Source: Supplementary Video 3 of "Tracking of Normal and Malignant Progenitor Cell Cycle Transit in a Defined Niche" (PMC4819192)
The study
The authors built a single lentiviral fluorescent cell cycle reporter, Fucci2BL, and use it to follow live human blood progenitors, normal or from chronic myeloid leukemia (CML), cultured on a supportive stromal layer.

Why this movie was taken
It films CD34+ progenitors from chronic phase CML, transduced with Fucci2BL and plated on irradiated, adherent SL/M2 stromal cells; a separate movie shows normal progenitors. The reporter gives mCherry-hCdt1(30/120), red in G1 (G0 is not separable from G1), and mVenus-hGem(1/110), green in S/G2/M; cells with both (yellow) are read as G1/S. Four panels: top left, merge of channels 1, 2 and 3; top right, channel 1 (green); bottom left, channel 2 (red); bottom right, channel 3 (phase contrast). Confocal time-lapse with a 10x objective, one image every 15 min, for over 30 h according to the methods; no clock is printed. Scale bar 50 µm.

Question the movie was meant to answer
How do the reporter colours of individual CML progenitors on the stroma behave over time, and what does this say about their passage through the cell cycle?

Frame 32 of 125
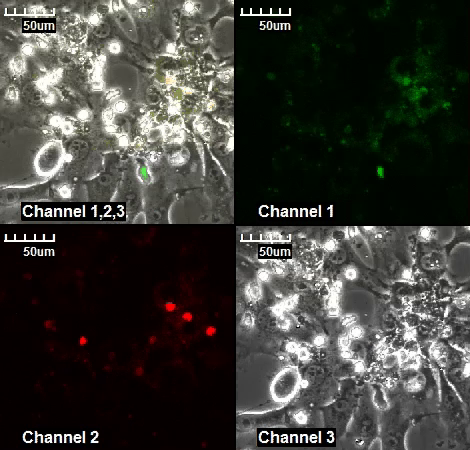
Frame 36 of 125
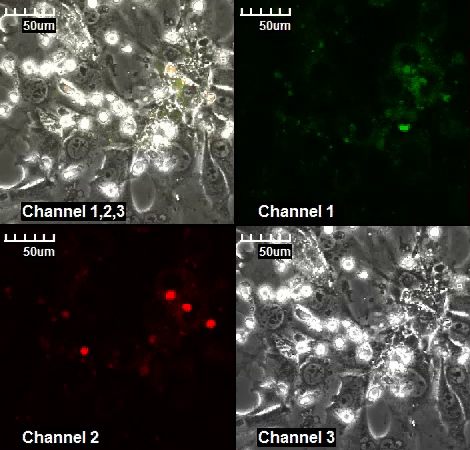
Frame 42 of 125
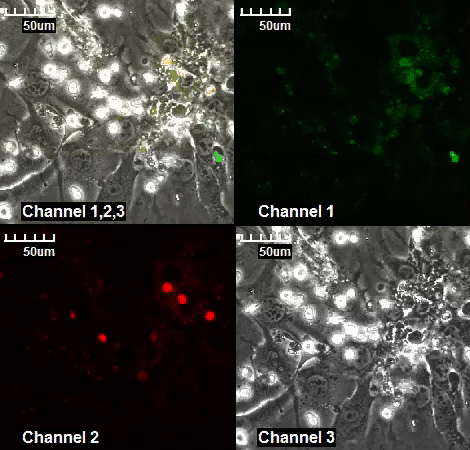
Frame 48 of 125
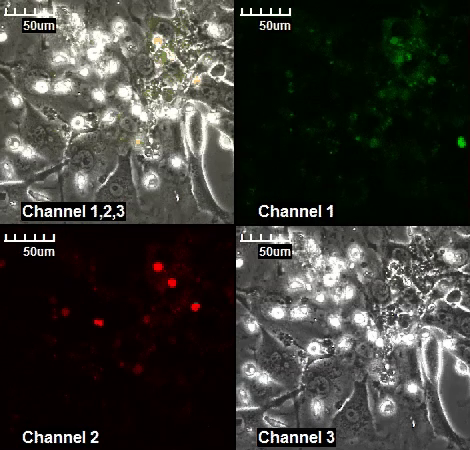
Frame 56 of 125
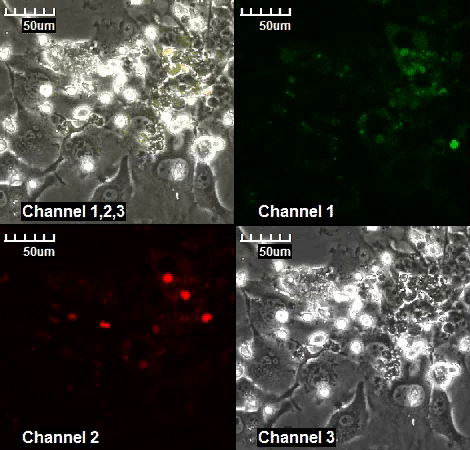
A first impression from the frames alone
A CML progenitor keeps high geminin reporter for nearly 24 h without visible division, yet stays motile. Seen: one strong mVenus-hGem cell with little mCherry is present from about 7 h 15 min to the end, apart from breaks at the field edge around frames 63 to 71, and no daughters or loss of mVenus appear. Known: APC/C destroys this fragment from late mitosis. One normal progenitor in the companion movie divided about 15 h after mVenus began to rise. Inference: G2 arrest, very slow S phase, or endoreplication. Replication stress or DNA damage linked to BCR-ABL is one possible cause. It is a single cell, and identity across the breaks is assumed.

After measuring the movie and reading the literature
One leukemia cell stays green without dividing
In one leukemia movie, 1 of 1 bright green progenitor kept its S/G2/M colour for up to about 31 hours without a visible division while crawling, but the cell leaves view twice, no test shows why it stayed green, and nothing ties it to leukemia.

No test of DNA content, cyclins or damage is possible on this movie, so why the cell stays green is open. What is seen is one cell, 1 of 1 bright green object in 1 CML movie.

The reporter is destroyed as a cell leaves mitosis, so a cell that stays green has normally not divided. This one is green from frame 2 to 125, earlier than first reported, and missing only in frames 27-29 and 64-65 near the field edges. At the 15-minute interval, confirmed against the paper's figure, that is about 31 h if it is one cell; the longest unbroken run is 14.75 h.

It is probably one cell: one bright object at a time, short gaps, fast enough to return. A division out of sight is unlikely, because in 2 of 2 normal divisions the green vanished within about half an hour. It crawls, flattens and rounds, then almost settles after frame 78.

Is it stalled? Two normal cells that divided grew clearly in spot size and total green beforehand. The CML spot and its green rose by about 20-40 percent, mostly before frame 37, then levelled. That early rise counts against a cell fixed from the start, and clipping in 14 of 48 late frames could hide a later one. A stall or very slow S/G2 is my best reading, at about even odds; a reporter that is not degraded, or an ordinary long phase, remain possible.

The link to leukemia is untested and not supported. The paper's plots give S/G2/M near 20 h for normal cells on this stroma and near 7 h for CML cells, the reverse of a CML delay, and each unbroken run here is shorter than the normal mean. The normal movie does not settle the matter: it has one small green object that persists about 17 h, but in phase it looks shrunken and it fades, so it may be dead.

The source paper does not describe this cell; its text is about G1 and its figure crop does not include it. The nearest paper I opened shows geminin-positive S/G2/M arrest in fibroblasts after doxorubicin. What is left as new is a single untreated CML progenitor, a new case of a known kind. Wider-field tracking of many cells, then DNA content and cyclin B1 on the same cells, would decide it.

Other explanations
Judged, not computed. (1) Reporter not degraded or red half lost from the cassette, or a post-mitotic cell that keeps mVenus, about 20%: fits the level signal and small spot; untestable here. (2) Ordinary long S/G2/M, about 20%: normal CD34+ mean is about 20 h on this stroma with error bar to about 27 h (Supp Fig 3b; about 19.5 h with bar to 23 h in Supp Fig 2e), and the early rise fits; against, no premitotic rise or division by 30.75 h. (3) Endoreplication, about 4%: mVenus never drops and the spot stays smaller than red nuclei (36-76 px, median 60, other channel). (4) Mitotic arrest after rounding at 78, about 4%: round for 12 h, but it was round earlier too and no chromatin is seen. (5) Autofluorescent or dying body, about 2%: no red, active crawling. Cutting across all: about 15-20% that at least one gap swaps in a different cell, which would leave at most 14.75 h seen.

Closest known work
Nearest opened: PMC4977570 (passages read): fibroblasts given doxorubicin arrest in S/G2/M, are geminin-reporter positive 4 and 8 days later and senescent. Same readout; differs in being drug-induced and in large flat adherent cells. PMC4819192 (opened): same movie; G1 delay and S/G2/M averages only. PMC3875446 (opened): S/G2/M colon cancer cells move more than G1 cells; same pairing of green and motility, other cells. Abstracts only: PMC4202296 (radiation lengthens HeLa Fucci green phase), PMC3832535 (BCR/ABL cells arrest in G2/M after etoposide), PMC5364389 (natural S-phase damage raises p21). PMC4414375: searched for Fucci words, no match. Left as new: only that it is one untreated CML progenitor on stroma.

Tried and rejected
Repeated or spliced frames: minimum consecutive phase difference 26.7, median 31.5. Wrong time base: matched to Fig. 3c. Autofluorescence: no red. Loss of mVenus in gaps: it returns bright at the field edge. Dimming in 67-77: about the same total spread over a flatter cell (50 vs 41 px; 11,799 vs 11,730). My first claim that the small S2 object is a normal counterpart: withdrawn after its phase image suggested a shrunken body. My first claim of no growth: narrowed, since area and green rise 20-40 percent early. The S2 track for cell C jumped to cell B after division and that part was discarded.

